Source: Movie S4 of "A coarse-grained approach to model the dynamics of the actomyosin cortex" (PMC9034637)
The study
The authors build a computer model of the actin and myosin layer under the cell membrane, and compare it with live imaging of follicle cells in Drosophila egg chambers, in which they alter the level of integrins, the membrane proteins that link actin to the cell's surroundings.

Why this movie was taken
It is the control, to be compared with a separate movie of follicle cells overexpressing the integrin subunits αPS1 and βPS. It shows a dissected, cultured egg chamber, imaged at the basal surface of the follicle cells. Green is LifeAct-GFP expressed from a ubiquitin promoter, a live marker of F-actin. The exact control genotype is not stated. Single panel. According to the methods, frames were taken every 30 s for up to 1 h on a confocal microscope, with 11 to 12 planes 0.42 µm apart covering the basal surface; maximum projections were used for analysis. The file has 100 frames, with no printed clock or scale bar.

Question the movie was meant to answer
How does F-actin at the basal surface of control follicle cells behave over time?

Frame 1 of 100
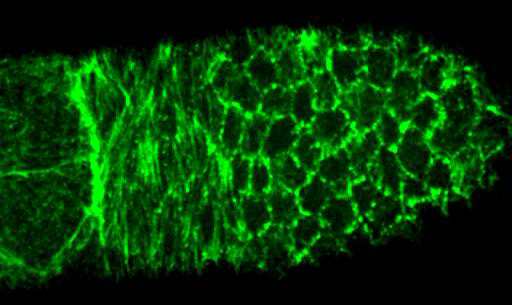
This is an egg chamber, in which a single-layered follicular epithelium wraps the nurse cells and oocyte. Each follicle cell turns its basal surface outward onto a basement membrane, where integrins couple that matrix to parallel bundles of actin and myosin. Known work shows that these bundles run around the chamber's circumference and, from stage 9 to 10B, strengthen and weaken repeatedly as myosin loads on them, helping the egg elongate rather than round up (PMC5399299); LifeAct-GFP follows the F-actin side of that cycle (PMC4759631). Integrin level should influence how firmly this network is anchored, so this control sets the baseline for the overexpression movie.

The chamber looks to be around stage 9–10, with the nurse cells probably at the left and the posterior pole at the right. LifeAct-GFP shows a regional difference: just behind a thick actin-rich boundary, probably where nurse cells meet oocyte, follicle cells carry dense fibres perpendicular to the long axis, some bundles much stronger than others. Further back, F-actin outlines the cells and their centres are nearly empty. Basal fibres may not yet have assembled there, or the imaged planes may cut those cells above their basal surface. A third possibility, if the chamber is as late as stage 10B, is that they are being lost: in other chambers posterior cells then weaken their basal actomyosin and ruffle, in a change that spreads forward (PMC11001887). Uneven fibre strength would fit cells at different phases of a cycle, but one frame cannot show oscillation.

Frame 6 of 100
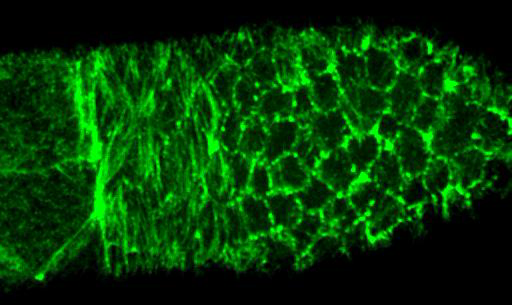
The follicle cells are remodelling basal F-actin locally, out of step with their neighbours, over about 2.5 minutes at the stated 30 s interval. In the fibre-bearing belt, the dense bundle group in the middle of the belt fades progressively, and another near its posterior edge weakens, while a bundle beside that one brightens into a compact focus. Opposite trends so close together argue against a simple focus shift or bleaching. They fit cell-by-cell cycles of actomyosin assembly and relaxation, though half a cycle does not prove oscillation, and myosin is not imaged.

Further back, the cells still lack parallel fibres, but their F-actin is far from static. One cell just behind the belt fills with a diffuse actin patch for about a minute, then clears as a strong band gathers along one edge. Actin may have flowed there, or the patch may have disassembled while the edge polymerised separately. Many borders also change shape and brightness between frames, probably more cortical turnover than cell rearrangement.

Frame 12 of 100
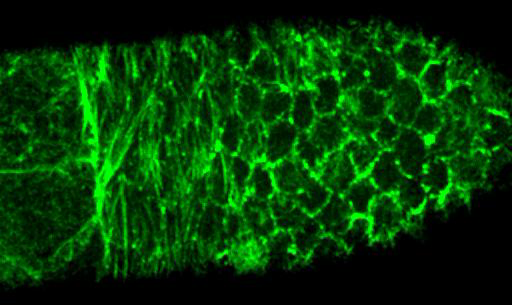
The follicle cells keep cycling basal F-actin individually, and one site now shows a reversal. In the middle of the fibre belt, where the dense bundles had been fading, a compact bundle group strengthens again within about a minute, stays strong for another minute or so, then weakens. Fade, recovery and renewed fade at about the same place favour pulsed assembly and relaxation over steady loss or bleaching, though cell identity is uncertain and one pulse sets no period. Meanwhile the compact focus at the belt's posterior edge disperses, while oblique fibres beside the anterior boundary become better defined.

Behind the belt, most pulsing cells form no parallel bundles, but near one lateral margin short fibres aligned around the circumference appear after about a minute and are clear by the end. Elsewhere a diffuse actin meshwork spreads across one cell centre and thins within about a minute as nearby borders sharpen, resembling the earlier patch-then-edge sequence. Near the opposite lateral margin, another patch appears and is still intensifying. These are probably transient basal or medial actomyosin networks, locally triggered, perhaps by Rho activity, which is not imaged here.

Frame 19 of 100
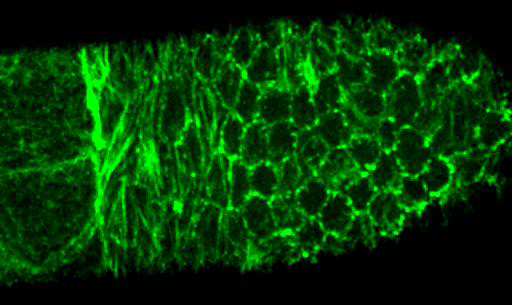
The mid-belt follicle cells are building basal bundles again after another slack phase. Their dense group loosens into a few thin fibres over about a minute, stays sparse, then reassembles into a compact bundle within the last minute. A second recovery at about the same site strengthens the case for repeated pulses, about 5.5 minutes apart from peak to peak, though one spacing at one site sets no period. Beside the anterior boundary, the oblique fibres thicken and shorten slightly earlier, then begin to thin, while just behind them a cell centre clears of fibres and stays clear. Neighbouring cells are therefore in different phases, probably through local myosin activation and fibre turnover.

Behind the belt, the patch near the lateral margin soon disperses and returns only weakly. Toward the opposite margin, the site that had drawn up short circumferential fibres gathers them into a bright cluster within about a minute, so parallel bundles can form behind the belt too, at least transiently.

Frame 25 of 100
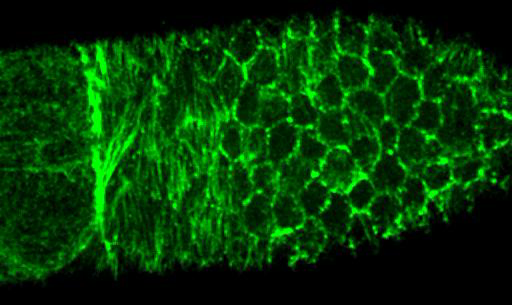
Pulses of basal actin assembly are passing between different follicle cells, and over these 3 minutes the activity moves toward the posterior side of the fibre belt. The mid-belt bundle holds for about a minute, then loosens into thin strands and does not recover. As it weakens, the compact focus behind it extends into a longer bundle and then disperses. Fibres also fill an area at the belt's posterior edge where cell outlines had been clear. This could be a travelling signal, but independently timed neighbours would look the same, and a slight focal shift may expose some of these fibres.

The oblique fibres beside the anterior boundary dwindle to one main strand within about a minute, then several parallel strands fill in beside it, so they re-form too, about 4 minutes after their last peak. Behind the belt, the bright cluster of circumferential fibres loosens into thin parallel strands over about 2–2.5 minutes, so its density was transient although some fibres remain. Another cell there fills with diffuse actin, then clears as a focus remains at its edge, repeating the patch-then-edge sequence; contractile flow or local disassembly could each explain it.

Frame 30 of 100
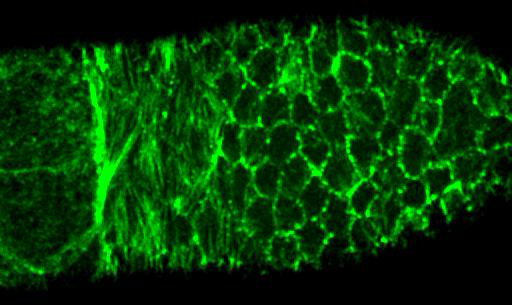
Basal actin assembly now builds at the front of the fibre belt as it breaks up behind, so last interval's posterior shift was not a lasting one-way wave. Over the first minute or so, the fibres filling the belt's posterior part thin out. Actin then concentrates along the border of the first clearly outlined cells and extends obliquely from it, and toward one lateral margin a cell centre clears until its outline shows. From about 1.5 minutes on, parallel fibres thicken in the sparse area behind the anterior boundary, and a mid-belt group also gathers. Opposite changes within one plane range favour local pulses over a focus shift.

The oblique strands are reduced to a single thin rod rooted at that boundary. LifeAct across the shaft falls by nearly half while the root stays strong, so loss of the outer strands explains the narrowing better than contraction gathering them together.

Behind the belt, one cell's diffuse patch lasts about 1.5 minutes, then clears while its edge stays strong. Near the opposite margin, short circumferential fibres condense into a dense patch, suggesting contraction of a transient network.

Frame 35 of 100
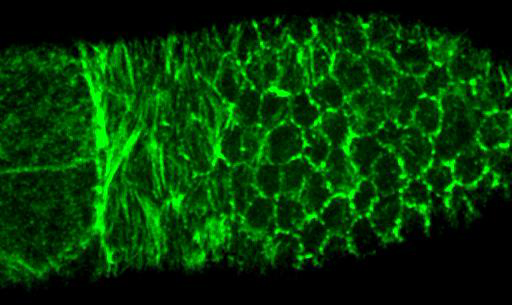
Follicle cells in the fibre belt pass through different stages of the assembly cycle side by side over these 2.5 minutes. The mid-belt group gathers into a dense bundle within about a minute, then resolves into a few separate strands that gradually thin. This third recovery comes roughly 6.5 minutes after the previous one, so the site pulses repeatedly but without a fixed period. As it thins, the oblique bundle beside the anterior boundary enters a new assembly phase: strands fill in beside the remaining rod, and LifeAct across the shaft rises by about a third while the root at the boundary weakens. New polymerisation along the shaft, or redistribution from the root, could supply it.

At the belt's posterior edge, beside the recently cleared cell, sparse parallel fibres give way to a dense actin patch that builds over about 1.5 minutes and begins to break up by the end. Its confined growth favours local actin assembly or contraction over a focus shift.

Behind the belt, the dense patch near the opposite margin loosens into fibres, then a strong band gathers along that cell's edge and remains to the end. The patch-then-edge sequence thus recurs, consistent with inward-built actin being swept to the border or being replaced by new edge assembly.

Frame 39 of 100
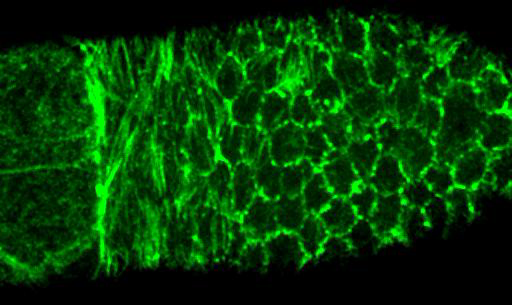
Actin assembly restarts beside an edge that had seemed to mark the end of a pulse. Behind the belt, the cell with the persistent edge band holds only a few faint circumferential fibres. After about a minute, a dense patch forms against the band, peaks 30 s later, then opens into a fan of fibres anchored there as the band shrinks. Patch-then-edge is therefore not a fixed one-way sequence: the edge can precede a new patch, perhaps by anchoring fibres that myosin gathers or by seeding new polymerisation.

In the fibre belt, the dense patch at the posterior edge disperses within about 1.5 minutes, leaving thin parallel fibres. Another posterior-edge cell loses central fibres until its outline shows, while a bundle group near the opposite lateral margin thickens. These opposite changes again favour cell-by-cell timing over a shared focus shift. The oblique bundle at the anterior boundary peaks early, then loses about half its LifeAct and separates into fine strands, which fits disassembly along with any fall in tension.

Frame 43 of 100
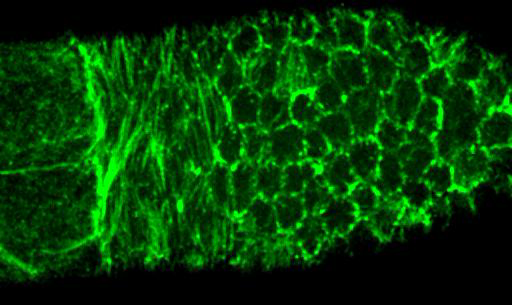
The follicle cells beside the anterior boundary start a new bundle-building phase. Their oblique strands fade further for about a minute, then haze and strands fill in near the root and thicken over the next minute into a dense wedge rooted at the boundary. LifeAct across the shaft nearly triples, so the thinning here was temporary and new actin assembly probably contributes, along with any myosin pulling and crosslinking. Toward one lateral margin, by contrast, the thick bundle group loosens into thin strands, while long fine fibres become clearer at the belt's posterior edge, so no shared clock sets the phases.

Behind the belt, the dense patch in the fan-bearing cell fades within 30 s. Thirty seconds later a strong band lines its edge and remains to the end, with faint circumferential fibres still ending on it. The edge thus both precedes and follows patches, as an anchoring site would, although integrin is not imaged. Near the other lateral margin, diffuse actin fills one cell, and another gains a dense patch that starts to break up 30 s later; on this curved flank, slight chamber movement could contribute.

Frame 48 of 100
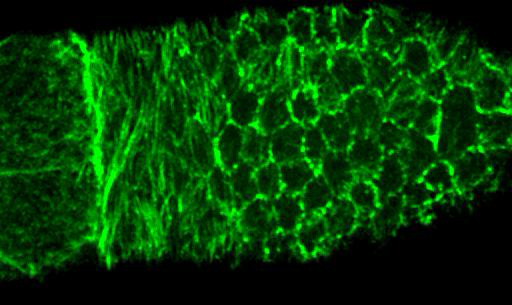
The fibre belt shifts from a few dense bundles toward finer, more evenly spread fibres as several follicle cells relax. The oblique bundle at the anterior boundary stays compact for about a minute, then separates into long strands still rooted there, so its strong phase was brief. The mid-belt group also thins. Near the lateral margin opposite the group that had just loosened, however, loose fibres condense into a dense group over 1.5–2 minutes and start spreading by the end, while a patch farther back peaks at about 1.5 minutes and disperses. These two nearby pulses nearly coincide, perhaps through mechanical coupling or by chance.

Behind the belt, the fan-bearing cell's edge band breaks up after about 30 s. A focus then flares on a nearby border for about a minute, and short circumferential fibres regather by the end. By contrast, a band along one side of a large cell near the posterior pole stays strong throughout these 2.5 minutes. Edge actin thus lasts for different times in different cells, while most patches are quickly rebuilt at different sites.

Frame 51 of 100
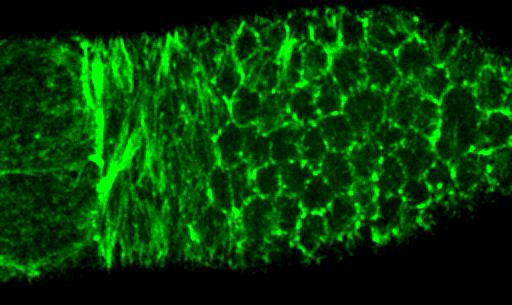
The front of the fibre belt turns from relaxation back to bundle building, with several follicle-cell sites strengthening within about a minute. The oblique strands stay long and separate for about 30 s, then thicken from their root at the anterior boundary into a broad, dense bundle. This comes roughly 4 minutes after their last strengthening, which itself followed the one before by about 4 minutes, so this site has pulsed fairly regularly so far, every 4–5 minutes. Toward one lateral margin, bundles alongside the boundary and just behind it also thicken, and a mid-belt group gathers. This partial synchrony could reflect mechanical coupling or chance. The dense group near the opposite margin loosens into finer fibres, which argues against a chamber-wide pulse or simple focus shift.

Behind the belt, the regathered short circumferential fibres condense into a thick bundle over about a minute, while a nearby cell's strong cortical ring weakens. Myosin pulling plus crosslinking probably compacts these bundles, though new actin assembly could add to their brightness.

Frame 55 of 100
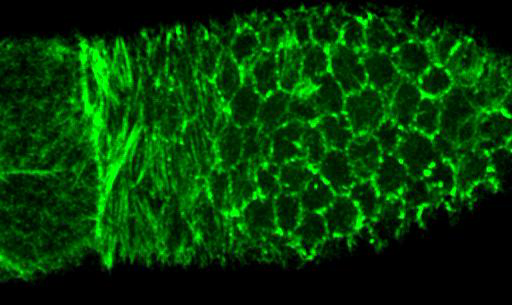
The bundle-building phase at the front of the fibre belt winds down over these 2 minutes, though its sites loosen at slightly different times. The oblique bundle stays broad and dense for about a minute, then narrows and separates into strands still rooted at the anterior boundary, regaining a little by the end. The bundle just behind the boundary toward one lateral margin weakens over the last minute, another farther back there fades almost completely, and the thick boundary bundle itself begins to loosen only at the end. Falling myosin tension, less crosslinking or actin disassembly could each explain this. These sites strengthened and now weaken at roughly similar times, which makes mechanical coupling or a shared local signal somewhat more plausible, though chance remains possible.

Between them, a cell centre empties until parts of its border show. In the posterior belt, hazy actin resolves into fine parallel fibres, so a focus shift alone is an unlikely cause.

Behind the belt, the thick circumferential bundle disperses within about a minute. A dense patch then appears close by within the last 30 s, while one posterior cell's cortical ring strengthens, so assembly there continues on separate local schedules.

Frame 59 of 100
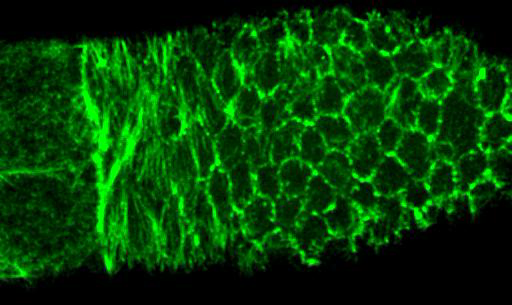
Follicle cells in the fibre belt again divide between local clearing and bundle building over these 2 minutes. In the middle of the belt, fine fibres give way to a rounded, actin-poor area within about a minute, and actin then builds into a dense, ragged band along its posterior edge. Just in front of it, a fibre group doubles in LifeAct over the same time. The clearing and edge accumulation resemble those behind the belt, so cells with parallel fibres may share that behaviour; contractile flow toward the border or separate edge assembly could explain it. Nearby, a bundle at one lateral margin thickens over about 1.5 minutes while the boundary bundle in front of it keeps loosening, which weakens the case for a shared signal at the front.

The oblique bundle thickens briefly at its root, then stays as long strands anchored to the boundary, without full compaction.

Behind the belt, the new dense patch peaks within 30 s and disperses over the next minute or so. A focus flares and weakens near the lateral margin, while a short oblique band forms farther back and remains to the end.

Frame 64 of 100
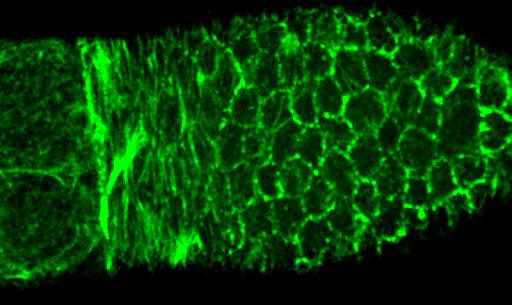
The follicle cells at the front of the fibre belt begin another bundle-building phase, while pulses just behind them rise and fall. The oblique strands stay narrow for about a minute, then thicken and draw together into a dense, shorter bundle with a frayed free end. This comes about 6.5 minutes after the last full compaction and fits renewed myosin pulling and crosslinking, perhaps with new actin assembly. The boundary bundle toward one lateral margin thickens only in the last minute.

In mid-belt, a dense group peaks after about a minute and then separates into thin fibres. A fan of fibres nearer the opposite margin also peaks and thins, just before a dense patch flares close behind it within the last minute. The rounded clearing refills with fine fibres as its ragged edge band narrows, so edge accumulation is again temporary.

Behind the belt, the short oblique band dissolves after about a minute, so it was not stable.

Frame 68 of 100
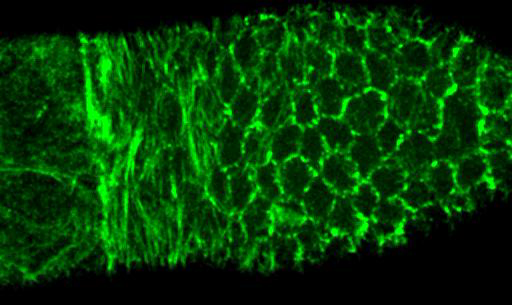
The follicle cells at the front of the fibre belt relax, while assembly passes briefly through cells further back. The oblique bundle stays compact for about 30 s, then narrows and splits. By the end its root has faded, leaving a thin strand that no longer clearly reaches the anterior boundary. Earlier relaxations kept that connection, so this one probably includes disassembly or release at the anchored end as well as lower myosin tension. The boundary itself breaks up beside that root, but the next stretch along it builds into a dense patch in the last minute.

The dense patch at the lateral margin loosens into fine fibres within about a minute, as a short bundle beside it peaks and thins. At the belt's posterior edge, actin lines a border, swells into a patch at about 1 minute, then disperses while parallel fibres just in front strengthen. This edge-then-patch order again shows that accumulation has no fixed direction.

Behind the belt, one marginal patch fades as a cell near the opposite margin fills with diffuse actin, favouring local timing.

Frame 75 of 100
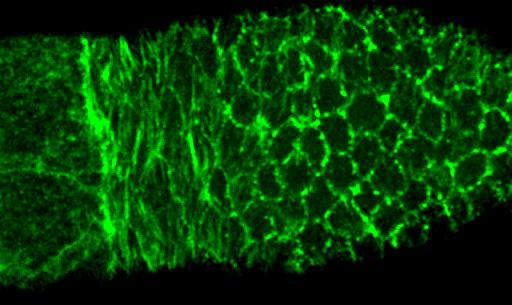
The fibre-belt follicle cells mostly pass from local compaction to relaxation over these 3.5 minutes, but they do so at different times. Near one lateral margin, separate strands gather into a dense wedge within about 1.5 minutes, hold for about a minute, then splay again. A group toward the opposite margin also peaks at about 1.5 minutes and spreads, while the bundle just behind the anterior boundary thins steadily. At the belt's posterior side, a broad array of crossing fibres resolves within about a minute into one narrow bundle that lasts to the end. Loss of the outer fibres could explain this as well as myosin-driven bundling.

In mid-belt, a rounded actin-poor area opens, and about 1.5 minutes later fibres converge there in a branched cluster, probably around a new contractile or anchoring focus.

Behind the belt, the diffuse patch clears within about a minute and a meshwork briefly fills another cell. Fine parallel fibres then appear near the posterior lateral margin, showing again that transient fibre assembly extends beyond the belt, although curvature could expose some of them.

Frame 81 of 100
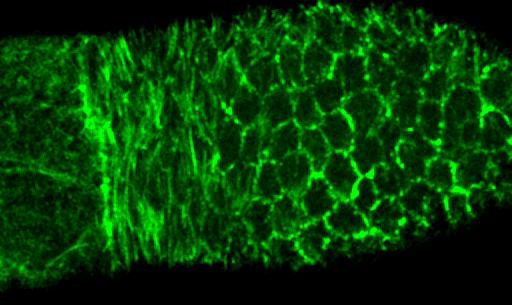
Follicle cells near one lateral margin of the fibre belt start a new bundle-building phase as the mid-belt cluster comes apart. The branched cluster loses its fibres within about a minute, leaving short strands and a brief focus, so it was not a lasting anchoring site. Beside it, fine fibres appear at about 1.5 minutes and gather over the next minute into a dense, fan-like wedge, which holds to the end. Myosin pulling and new polymerisation could both contribute. Another group nearer the opposite margin strengthens in the last minute.

The narrow bundle at the belt's posterior side survives all 3 minutes, thinning only slightly while its neighbours turn over. It may be better crosslinked or anchored, though neither is measured. At the anterior boundary, one stretch of thick actin thins and breaks into separate strands after about 2 minutes. Another stretch holds a dense meshwork that extends thin spikes away from the belt, toward the nurse cells; they look like filopodia, which in other chambers radiate from basal stress fibres and anchor neighbouring cells to each other (PMC7174421).

Behind the belt, borders around one junction strengthen in the last minute, while a straight fibre near the posterior margin sharpens at about 1.5 minutes and remains to the end.

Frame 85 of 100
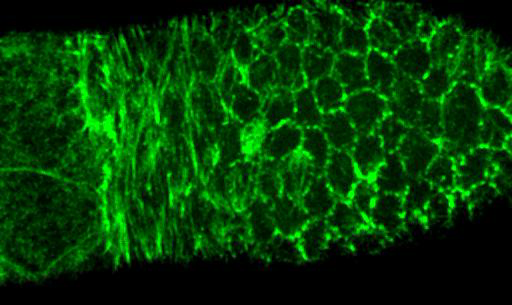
Assembly shifts to a cluster of follicle cells just behind the fibre belt, where three close neighbours build basal networks over these 2 minutes. One cell shows a faint haze at about 1 minute, fills with fine oblique fibres 30 s later, and by the end holds a dense patch concentrated toward one end, as expected if myosin gathers newly assembled actin. A second grows a fan of fibres from a junction at about 1 minute and keeps it, while fine parallel fibres spread across a third. Their close timing suggests a shared local signal or mechanical coupling, but cells next to them stay empty, which argues against a focus shift.

In the belt, the fan-like wedge near one margin breaks into strands within about a minute. The group nearer the opposite margin does the opposite, condensing into a dense, star-shaped patch at 30 s to 1 minute before it loosens. The long-lived narrow bundle also survives this interval but thins by the end, so any extra stability is relative.

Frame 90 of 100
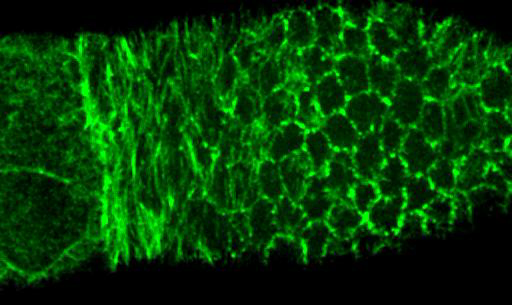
The cluster of follicle cells just behind the fibre belt now disassembles its basal networks, but each cell does so differently. The dense patch opens into a loose meshwork within about a minute and leaves only a faint web. The fan loses its bright root over the same minute, its fibres linger for about 30 s more, and the cell then largely clears to its outline. The third cell keeps fine parallel fibres throughout. Similar starts with different endings suggest that any shared trigger does not set how long a network lasts; local crosslinking or anchorage might.

In the belt, the narrow posterior bundle thickens within about a minute and persists, so its earlier thinning was reversible, assuming it is the same bundle. Near one lateral margin, fibres gather from about 1.5 minutes into a dense wedge while the area just behind empties, favouring local contraction or assembly over a focus shift. Near the posterior pole, short parallel fibres appear in the last minute.

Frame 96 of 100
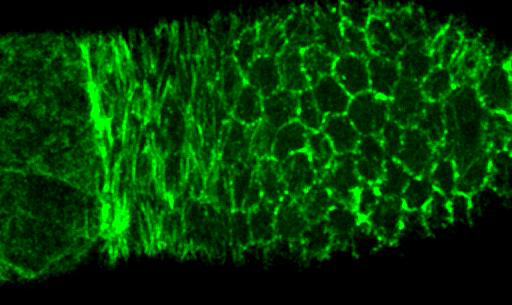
The mid-belt follicle cells run through a nearly complete contraction-like pulse in these 3 minutes. Fibres converge into a V within about a minute, condense into a dense, star-shaped patch over the next 30 s to 1 minute, then fray into separate strands as the area just behind empties. A patch of the same shape stood at the same place about 5 minutes earlier, so fibres can repeatedly gather around one local focus, probably by myosin pulling and crosslinking. Actin along the anterior boundary meanwhile consolidates into a thick, continuous band that outlasts the patch, and a dense patch also builds beside it near one lateral margin. The dense wedge just behind that thins to strands, so timing remains local.

The long-lived posterior bundle thins from the first 30 s and is hard to identify by the end: its stability was temporary.

At the belt's posterior edge, diffuse actin clears until more cell outlines show, and a branched focus forms at a nearby junction in the last minute. The short parallel fibres near the posterior pole also fade, confirming transient assembly there, although curvature could affect their visibility.

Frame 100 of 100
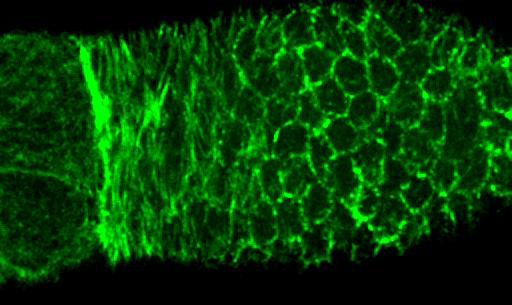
The fibre-belt follicle cells end the movie still pulsing, with one site contracting as another relaxes over these 2 minutes. In mid-belt, oblique fibres draw together within about a minute into a dense, forked wedge that holds to the end, while the area just behind stays actin-poor. This is the third gathering at that site, about 3 minutes after the second and against about 5 minutes between the first two, so the pulses recur there without a fixed spacing. Beside the anterior boundary near one lateral margin, a dense patch holds for about a minute and then loosens into parallel strands, although the boundary band itself stays thick. A compact focus farther back in the belt appears and disperses within about 1.5–2 minutes. Local myosin pulling, crosslinking and actin turnover could explain these changes.

Behind the belt, the branched focus at a junction clears within about 30 s, so it was brief. Diffuse actin then refills the belt's posterior edge from about 1 minute.

Over nearly 50 minutes, this control shows repeated, mostly cell-by-cell remodelling within a lasting regional pattern, the baseline for judging how extra integrin changes it.

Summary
Follicle cells cover the egg chamber, and known work shows that integrins link basal actomyosin bundles to the surrounding basement membrane. In this control, LifeAct-GFP shows F-actin constantly remodelling within a lasting regional pattern. A belt behind the anterior boundary keeps mainly circumferential fibres, while more posterior cells show mostly cortical outlines from 0 to 49.5 min. Within the belt, individual sites gather actin into dense bundles over about 1–2 min, then loosen into strands. The mid-belt site peaks at about 3.5, 9, 15.5, 21, 25 and 30 min, though cell identity is uncertain. An oblique bundle at the boundary strengthens at about 8, 12, 17, 21, 25.5 and 31.5 min, and its root fades by 33.5 min. Neighbours are usually in different phases, with partial synchrony near 25 min: brightness changes in adjoining patches of about cell size correlate only weakly (about 0.3), and not at all a few cells apart. Behind the belt, patches, edge bands and short fibres form and dissolve within minutes. Myosin pulling, crosslinking and actin turnover probably drive these changes, but only F-actin is imaged.

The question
Basal F-actin in these control cells is dynamic but regionally organised: dense bundles form and loosen repeatedly, roughly every 4–6.5 min at the two best-followed sites, mostly cell by cell, and without net loss across the belt. The movie answers this clearly as description and partly as mechanism. Frames 17, 25, 35, 43, 52 and 64 show the oblique bundle strong; frames 21, 30, 41, 48 and 68 show it thinned. Frames 6–19 show mid-belt fading and recovery, and frames 90–96 a nearly complete pulse. Frames 1 and 100 show the lasting belt-versus-posterior pattern. The movie cannot give a reliable period without per-cell measurement, separate contraction from turnover, or show what integrin does without the overexpression movie.

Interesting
The fibre belt ends rather sharply while posterior cells keep mostly empty centres throughout. This could reflect position-dependent basal actomyosin maturation. It could also be the reverse, a loss that starts posteriorly: in other chambers, from stage 10B, posterior cells weaken and disorganise their basal actomyosin while ruffling, and the change spreads forward (PMC11001887). Persistence is clear, but the cause is uncertain because curvature may place posterior basal surfaces outside the imaged planes. Tilted volumes with a basement-membrane marker, staged chambers and hours-long imaging with Rac and Rho sensors would test these.

The oblique bundle rebuilds every 4–6 min from the same boundary root, then loses that root. Its LifeAct falls and rises with each cycle, so actin is probably lost and added rather than only spread and regathered. A semi-stable anchor may eventually release, as filopodia linking follicle cells can do elsewhere (PMC7174421). I am fairly confident of the recurrence, less of the release. Co-imaging talin or βPS integrin with myosin, plus laser cutting of the bundle, would test anchorage and tension.

Behind the belt, actin patches and edge bands alternate in no fixed order (frames 6, 25, 39 and 43). Flow to and from the edge, or separate local assembly, could explain this. The varied order is moderately certain, its mechanism unknown. Photoconvertible actin would distinguish flow from assembly; a Rho sensor could test local triggering.

